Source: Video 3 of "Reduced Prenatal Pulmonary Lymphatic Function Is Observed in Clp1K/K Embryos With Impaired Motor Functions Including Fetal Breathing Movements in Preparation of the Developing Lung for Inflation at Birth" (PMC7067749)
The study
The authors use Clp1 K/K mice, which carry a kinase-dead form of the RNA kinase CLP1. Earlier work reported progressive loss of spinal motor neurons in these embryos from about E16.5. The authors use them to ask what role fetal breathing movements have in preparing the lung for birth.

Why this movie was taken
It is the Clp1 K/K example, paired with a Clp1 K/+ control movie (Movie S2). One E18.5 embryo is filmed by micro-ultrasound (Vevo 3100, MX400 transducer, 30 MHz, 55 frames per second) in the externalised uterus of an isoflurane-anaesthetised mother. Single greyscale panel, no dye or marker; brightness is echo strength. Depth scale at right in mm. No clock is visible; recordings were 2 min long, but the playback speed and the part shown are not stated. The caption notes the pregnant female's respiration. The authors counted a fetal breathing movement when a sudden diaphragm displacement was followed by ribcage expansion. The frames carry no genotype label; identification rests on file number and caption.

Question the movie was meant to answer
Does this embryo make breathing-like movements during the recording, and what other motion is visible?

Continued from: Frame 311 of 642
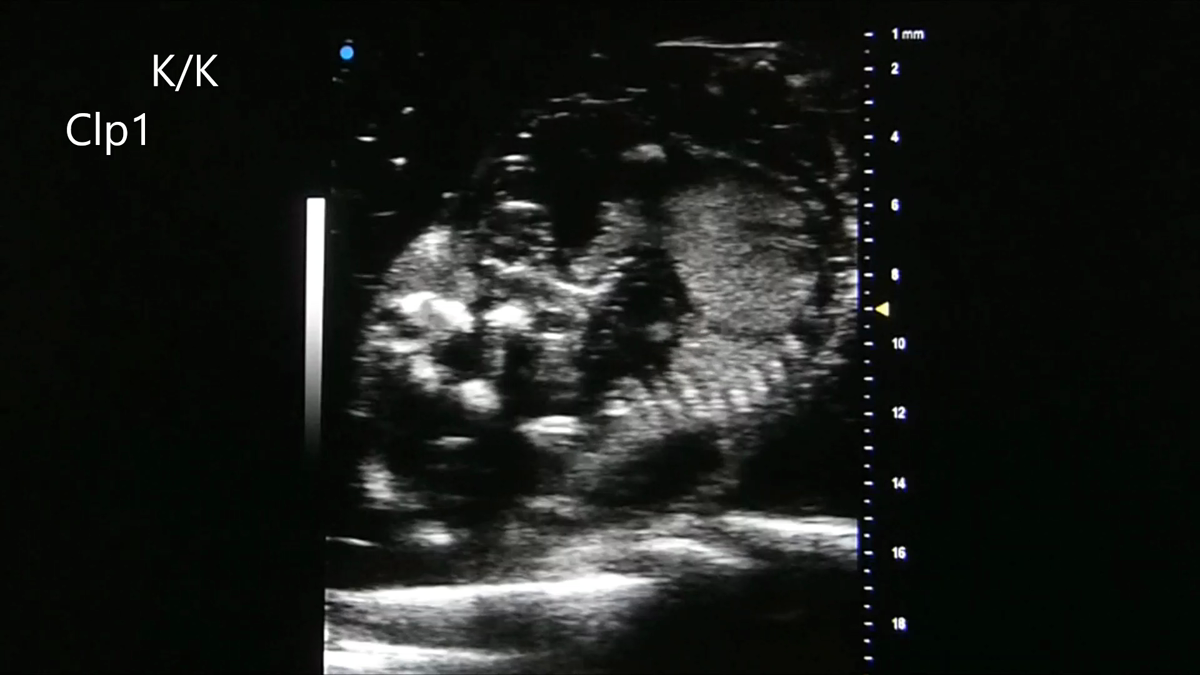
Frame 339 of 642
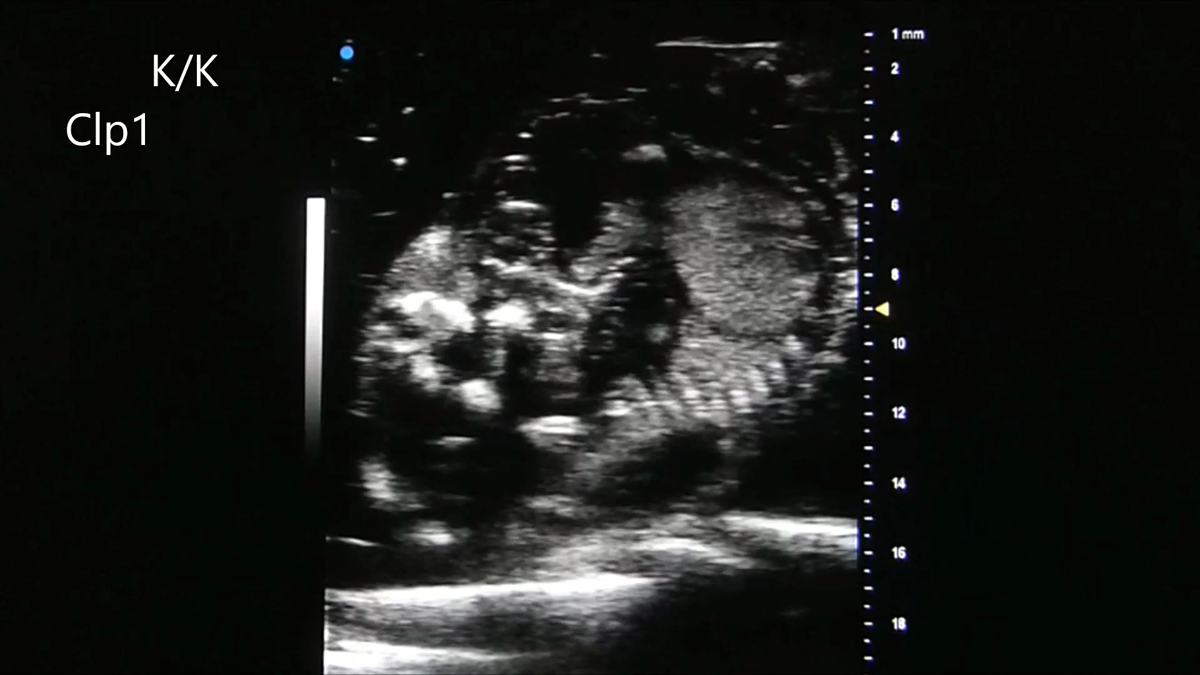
The mother probably breathes again near frame 320, as predicted, and the fetus is again only carried along. It is still at rest at 316. By 320 its tail-ward trunk has tilted, the probable liver has narrowed beside a wider dark gap, the far end of the rib-like row has been displaced, and the tissue boundary beneath the fetus has shifted and blurred. Most of this has reversed by 325, and the trunk rests from about 330 to 339. Pushes from 28 to 322 now span seven nearly equal intervals of about 42 frames, strong support for a single maternal pacemaker.

The chest-liver border tilts with the trunk and the ribs do not expand separately, so no fetal breath is visible. The fetus also makes no trunk or head movement of its own after the push. Widespread spinal motor neuron loss could cause that wider stillness, but so could isoflurane or fetal rest. Near frame 339, with the trunk still, the border and the small chest echo again twitch toward the head, probably a heartbeat about 30 frames after the last. The heart moves on a timetable separate from the mother's.

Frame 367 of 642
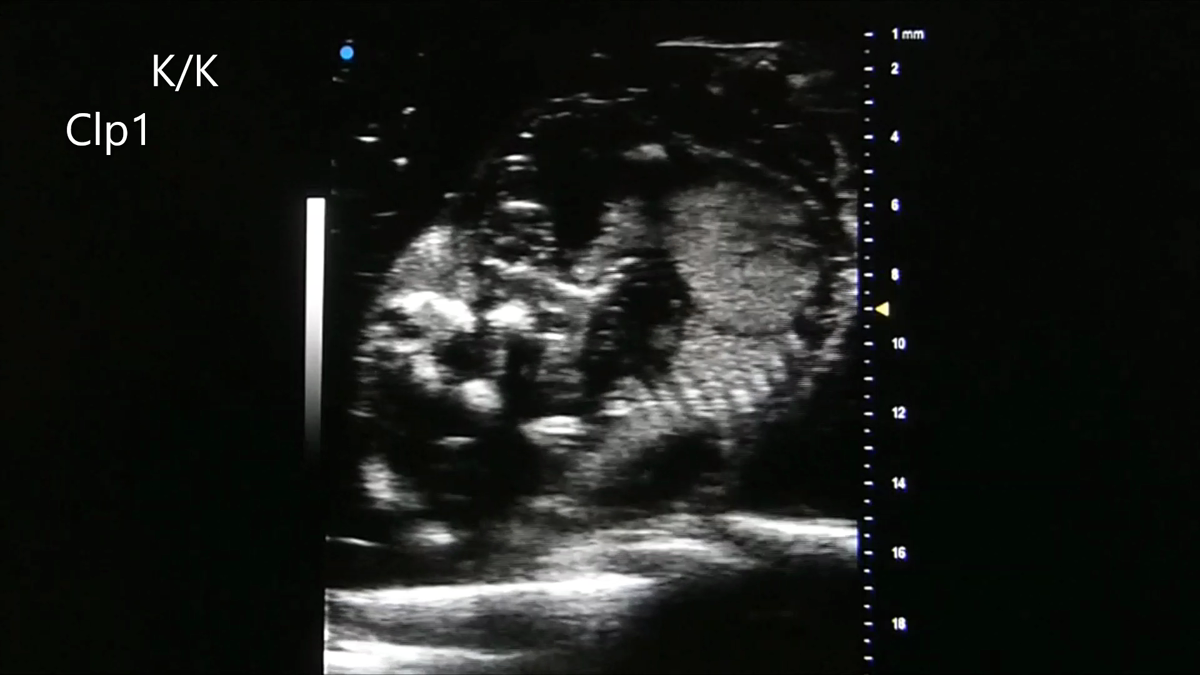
The mother probably breathes again between frames 360 and 365, keeping the roughly 42-frame beat, and the fetus is carried along once more. The trunk lies still through 358. By 362 the dark gap behind the probable liver has opened, the liver's echoes have changed and the tail-ward end of the rib-like row has been displaced. The tissue boundary beneath the fetus tilts and blurs with it around 363 to 365, so the force again seems to come from outside. At 367 the gap is narrowing but not closed: the trunk moves out quickly and recoils more slowly, as soft tissue would after a brief shove.

The border tilts with the trunk during the push and the ribs do not spread, so I see no diaphragm contraction in the rest or the push. The probable heartbeat that began near 339 fades by about 345, and I see no other before the push begins, although the push itself could hide one. The heart is therefore still in its slower stretch.

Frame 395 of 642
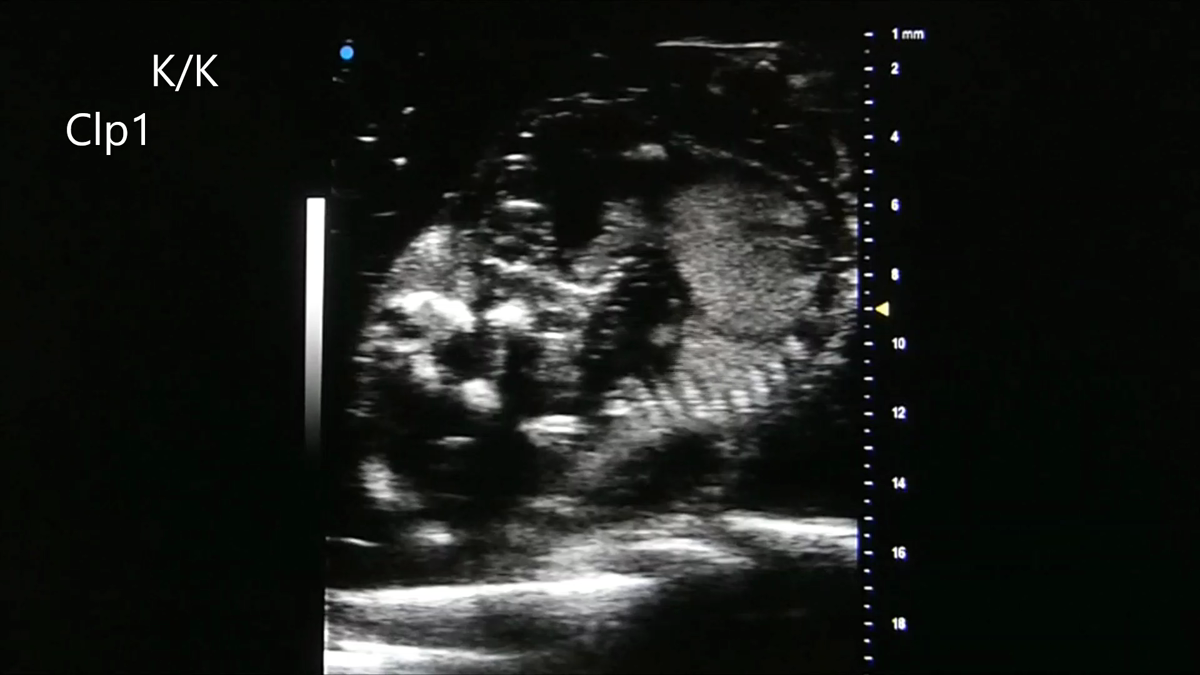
The fetus finishes its passive recoil from the mother's last breath and then rests, making no visible breath of its own. By about frame 376 the dark gap behind the probable liver has narrowed and the tail-ward end of the rib-like row is back in its resting position. Both hold through frame 395, as does the tissue beneath the fetus. If the roughly 42-frame rhythm continues, the next maternal push is due near frame 403.

In this pause the ribs stay evenly spaced and the border is never pulled toward the abdomen, so neither part of a fetal breath appears. Another silent rest is consistent with weak phrenic drive, but it does not exclude anaesthetic depression or a normal pause.

Near frame 373, late in the recoil, the small chest echo brightens as the border beside it twitches about 0.1 mm toward the head, probably a heartbeat some 34 frames after the last. Another begins as the interval ends, near 395, after only about 24 frames, so the heart seems to be returning to its earlier, quicker pace.

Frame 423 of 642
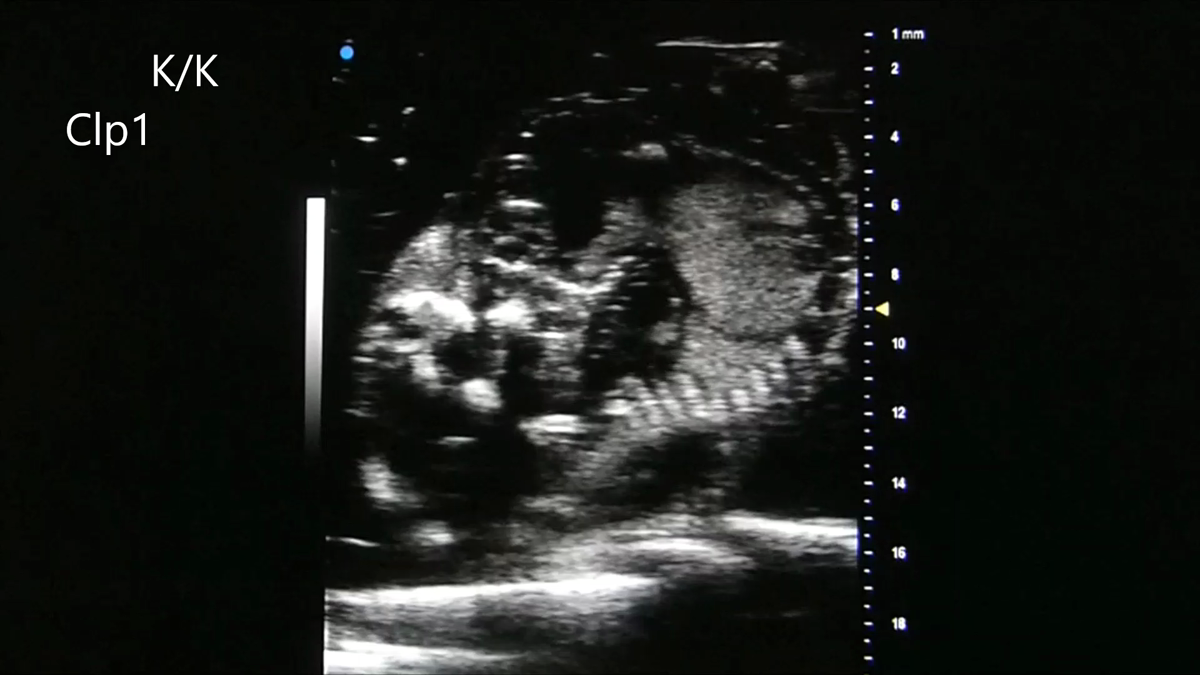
The mother probably breathes again near frame 406, on the predicted beat, and the fetus is once more carried passively. The trunk rests through frame 400. By 404 to 408 the probable liver has narrowed beside a wider dark gap, and the tail-ward end of the rib-like row is displaced. The bright tissue boundary beneath the fetus also shifts and blurs. Recoil is partial at 409 and essentially complete by 414, again slower than the outward shove. Pushes from 28 to 407 now span nine intervals of about 42 frames.

The border tilts with the trunk, and the ribs do not expand separately during the push or the rest through 423. The maternal shove therefore neither contains nor visibly triggers a fetal breath, consistent with weak phrenic drive but not proof of it. Probable heartbeats near 397 and 419, before and after the push, each draw the border about 0.1 mm toward the head and tighten the small chest echo. Their 22-frame spacing matches the start of the recording, and the push between them does not reset it.

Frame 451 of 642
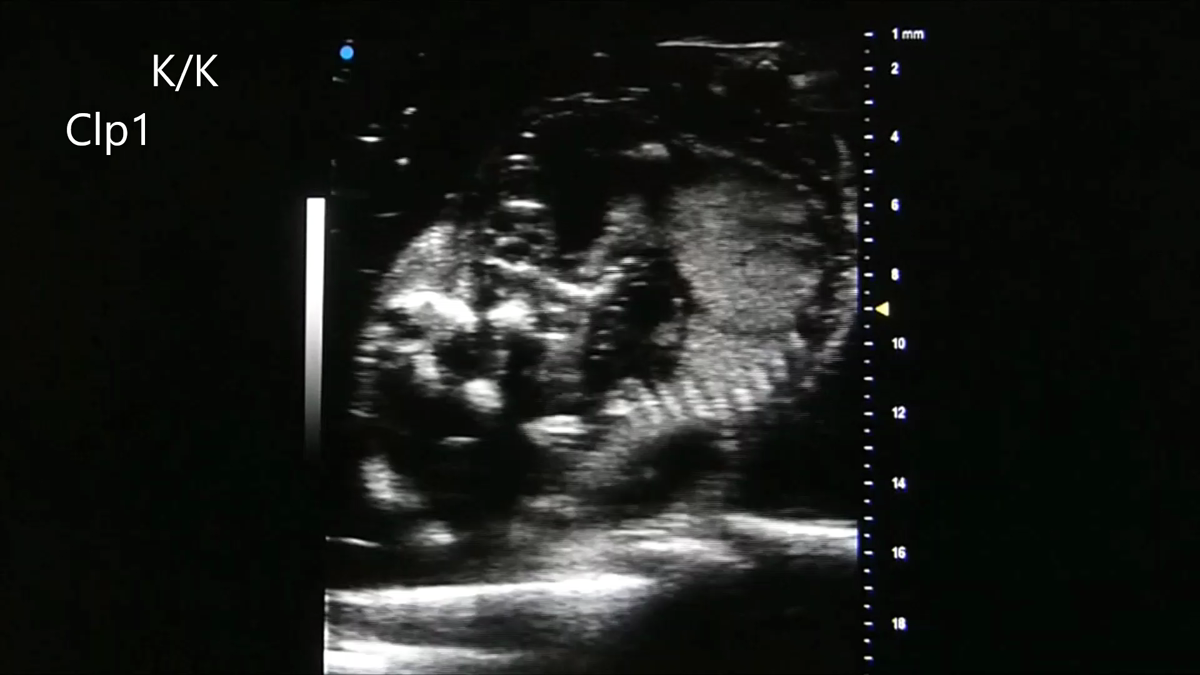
The mother probably breathes again near frame 447, about 42 frames after the last push, and the fetus is again carried passively. The trunk lies still through 442. At 446 its tail-ward end is caught in motion: the liver is smeared, the dark gap behind it is opening, and the end of the rib-like row blurs along with the tissue boundary beneath the fetus. At 451 the trunk is still displaced, with a wide gap and altered tissue beneath, so recoil is not complete. Pushes from 28 to 447 now span ten nearly equal intervals.

A fetal diaphragm contraction should move the chest-liver border first and toward the abdomen; instead the far end of the trunk leads, the facial bones are jolted by about 0.1 mm, and the ribs shift without spreading. No fetal breath is visible. Just before the push, around 439 to 443, the small chest echo brightens and is drawn toward the head with the border while the trunk is still. This is probably a heartbeat, some 22 frames after the last, so the regular quicker pace continues.

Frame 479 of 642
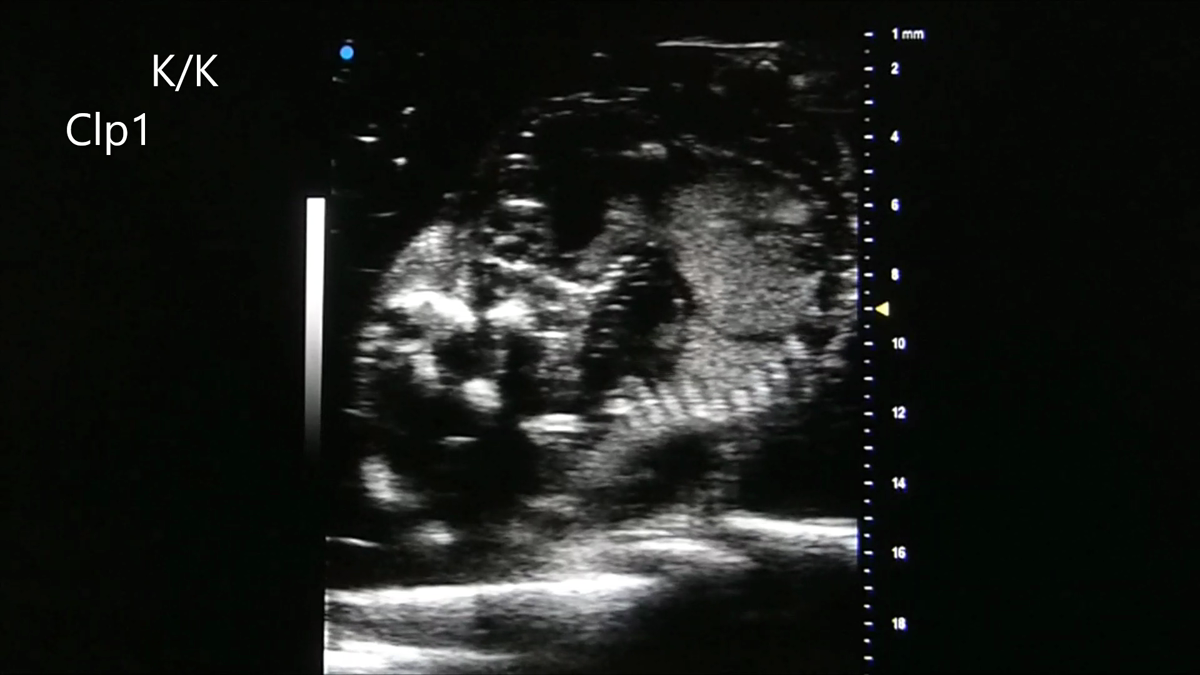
The fetus recoils from the mother's last breath and then rests, making no visible breath of its own. Its tail-ward trunk is mostly back by frame 456, and by about 460 to 465 the dark gap behind the probable liver has narrowed and the end of the rib-like row has resettled. Fetus and underlying tissue then hold still through 479. On the roughly 42-frame rhythm, the next maternal push is due near 488.

The recoil is not quite complete. Since about frame 320 each push has left the facial bones a few hundredths of a millimetre further tail-ward, adding up to about 0.1 mm, while they scarcely move between pushes. The mother's shoves are probably ratcheting a slack fetus along. That fits low motor output generally, from motor neuron loss, isoflurane or a rest period. The ribs do not spread, so no diaphragm contraction is visible. Near frame 464, in full rest, the border and the small chest echo are again drawn toward the head as the echo brightens, probably a heartbeat on the 22-frame pace.

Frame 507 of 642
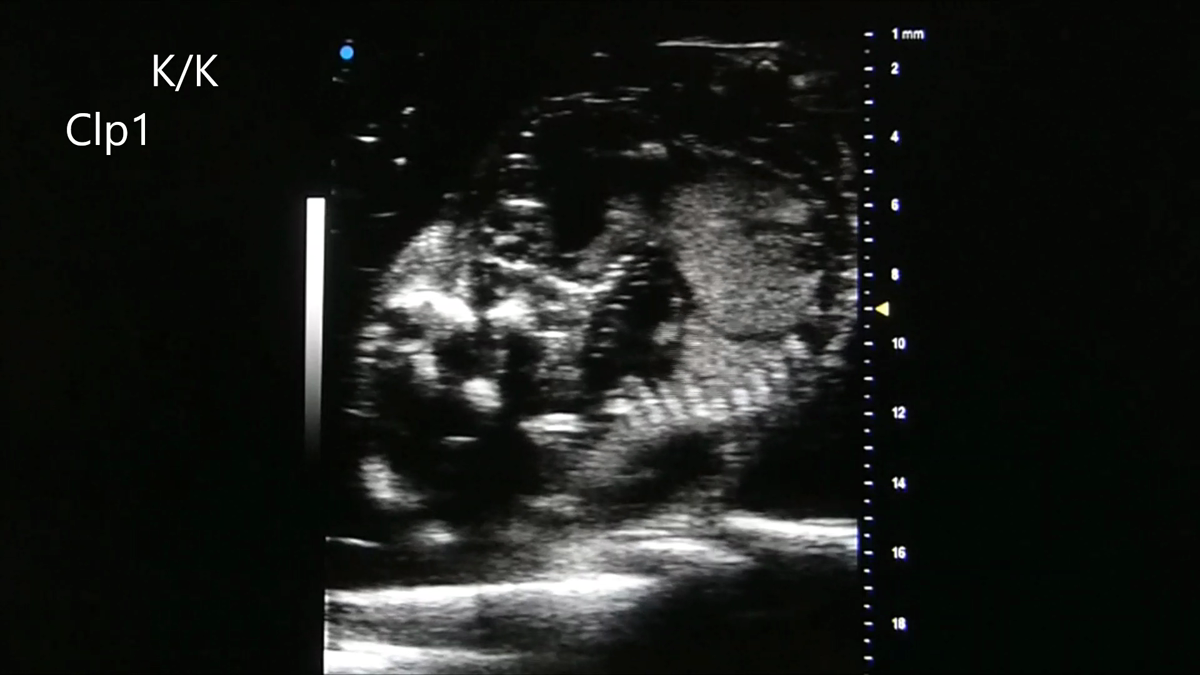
The mother probably breathes again near frame 489, on the predicted beat, and carries the fetus with her. The trunk is still at rest at 484. By 488 the probable liver has narrowed beside a wider dark gap, the tail-ward end of the rib-like row has tilted, and the tissue boundary beneath the fetus has shifted and blurred. Recoil is partial at 493 and nearly complete by 498. Pushes from 28 to 490 now span eleven intervals of about 42 frames.

The bright structures on the head-ward side of the chest also smear at 488, so the shove reaches the whole fetus. The ribs do not spread during the push or the rest to 507, so I see no fetal breath.

The small chest echo brightens from 479 to 484, and again from 502 to 507, while the trunk is still, and each time the chest-liver border is drawn about 0.1 mm toward the head. Both fall on the 22-frame series seen near 419, 441 and 464. The heart is very probably beating at a regular pace while the diaphragm stays silent.

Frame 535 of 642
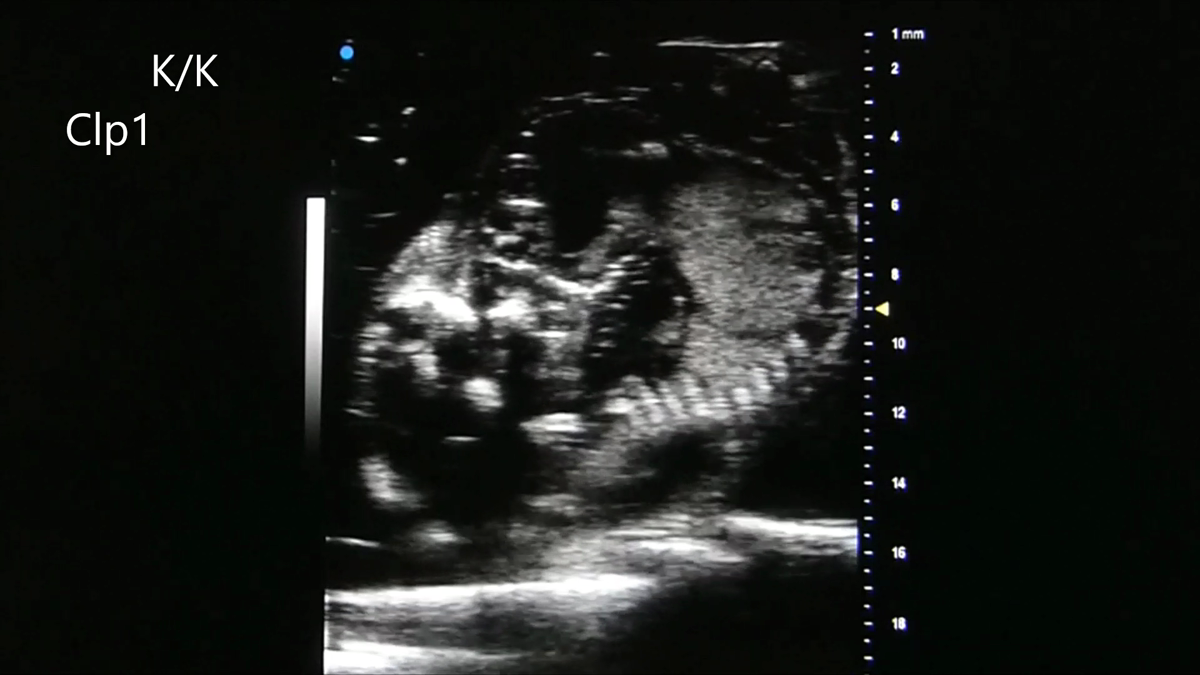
The mother probably breathes again between frames 527 and 531, on the predicted beat, and the fetus is carried passively once more. The trunk rests through 526. By 530 the probable liver has narrowed, the dark gap behind it has opened, and the tail-ward end of the rib-like row has tilted, while the tissue boundary beneath the fetus tilts too. At 535 the gap is closing but the liver's internal echoes have not returned to their resting pattern, so recoil is incomplete. Pushes from 28 to 531 now span twelve intervals averaging about 42 frames.

The ribs do not spread in the rest or the push, and the chest-liver border is never pulled toward the abdomen on its own, so no fetal breath is visible. The small chest echo fades after the probable heartbeat near 508 and stays dim until about 525. The next beat, due near 530 on the 22-frame pace, coincides with the push; the echo is clear again there, but the two movements cannot be separated.

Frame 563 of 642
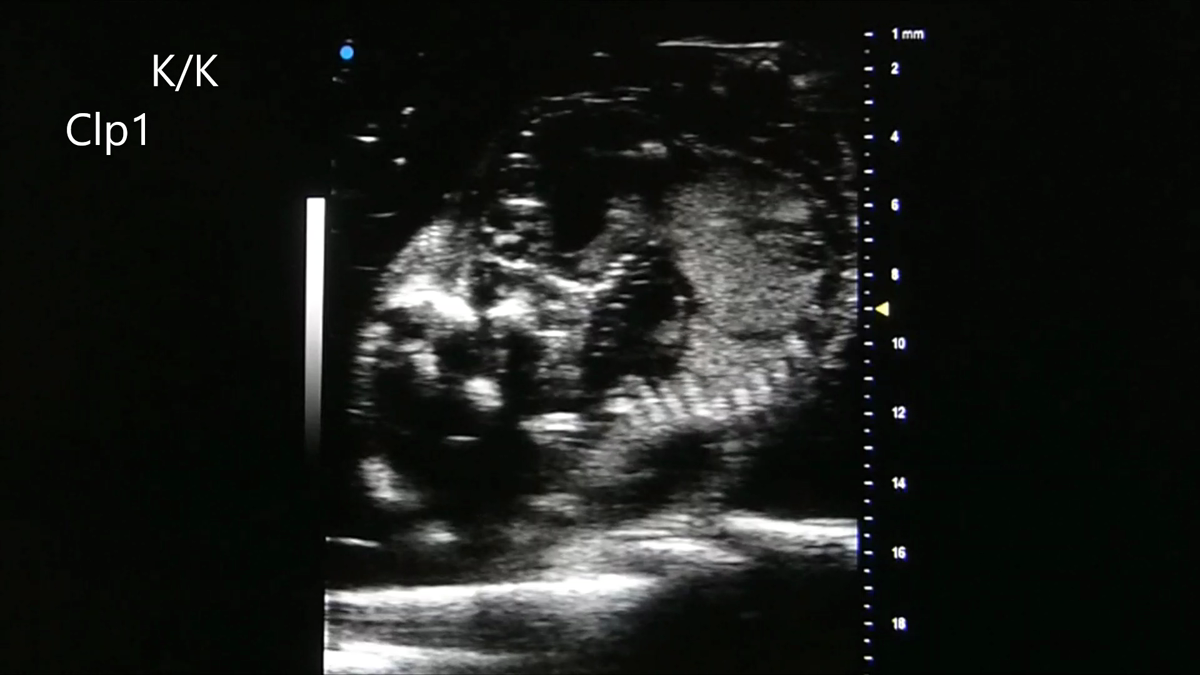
The fetus completes its recoil from the mother's last breath and then rests, making no visible breath of its own. The dark gap behind the probable liver has narrowed by about frame 540 to 544, and the liver's internal echoes are back to their resting pattern by about 549. The trunk and the tissue beneath it hold still through 563, and the next maternal push is due near 572. The facial bones have settled about 0.04 mm further tail-ward than before the push, the largest such step yet.

The ribs keep their spacing and the border is not pulled toward the abdomen, so the liquid-filled lung gets no visible diaphragm-driven stretch here. The maternal shoves probably do not replace it, because they tilt the trunk without clearly enlarging the chest. The cause of the silence remains open between motor neuron loss, isoflurane and a normal pause.

Around 551 to 555 the small chest echo tightens, brightens and moves toward the head with the border, then relaxes by about 558 while the trunk stays still. This complete contraction and relaxation is very probably a heartbeat, on the 22-frame pace.

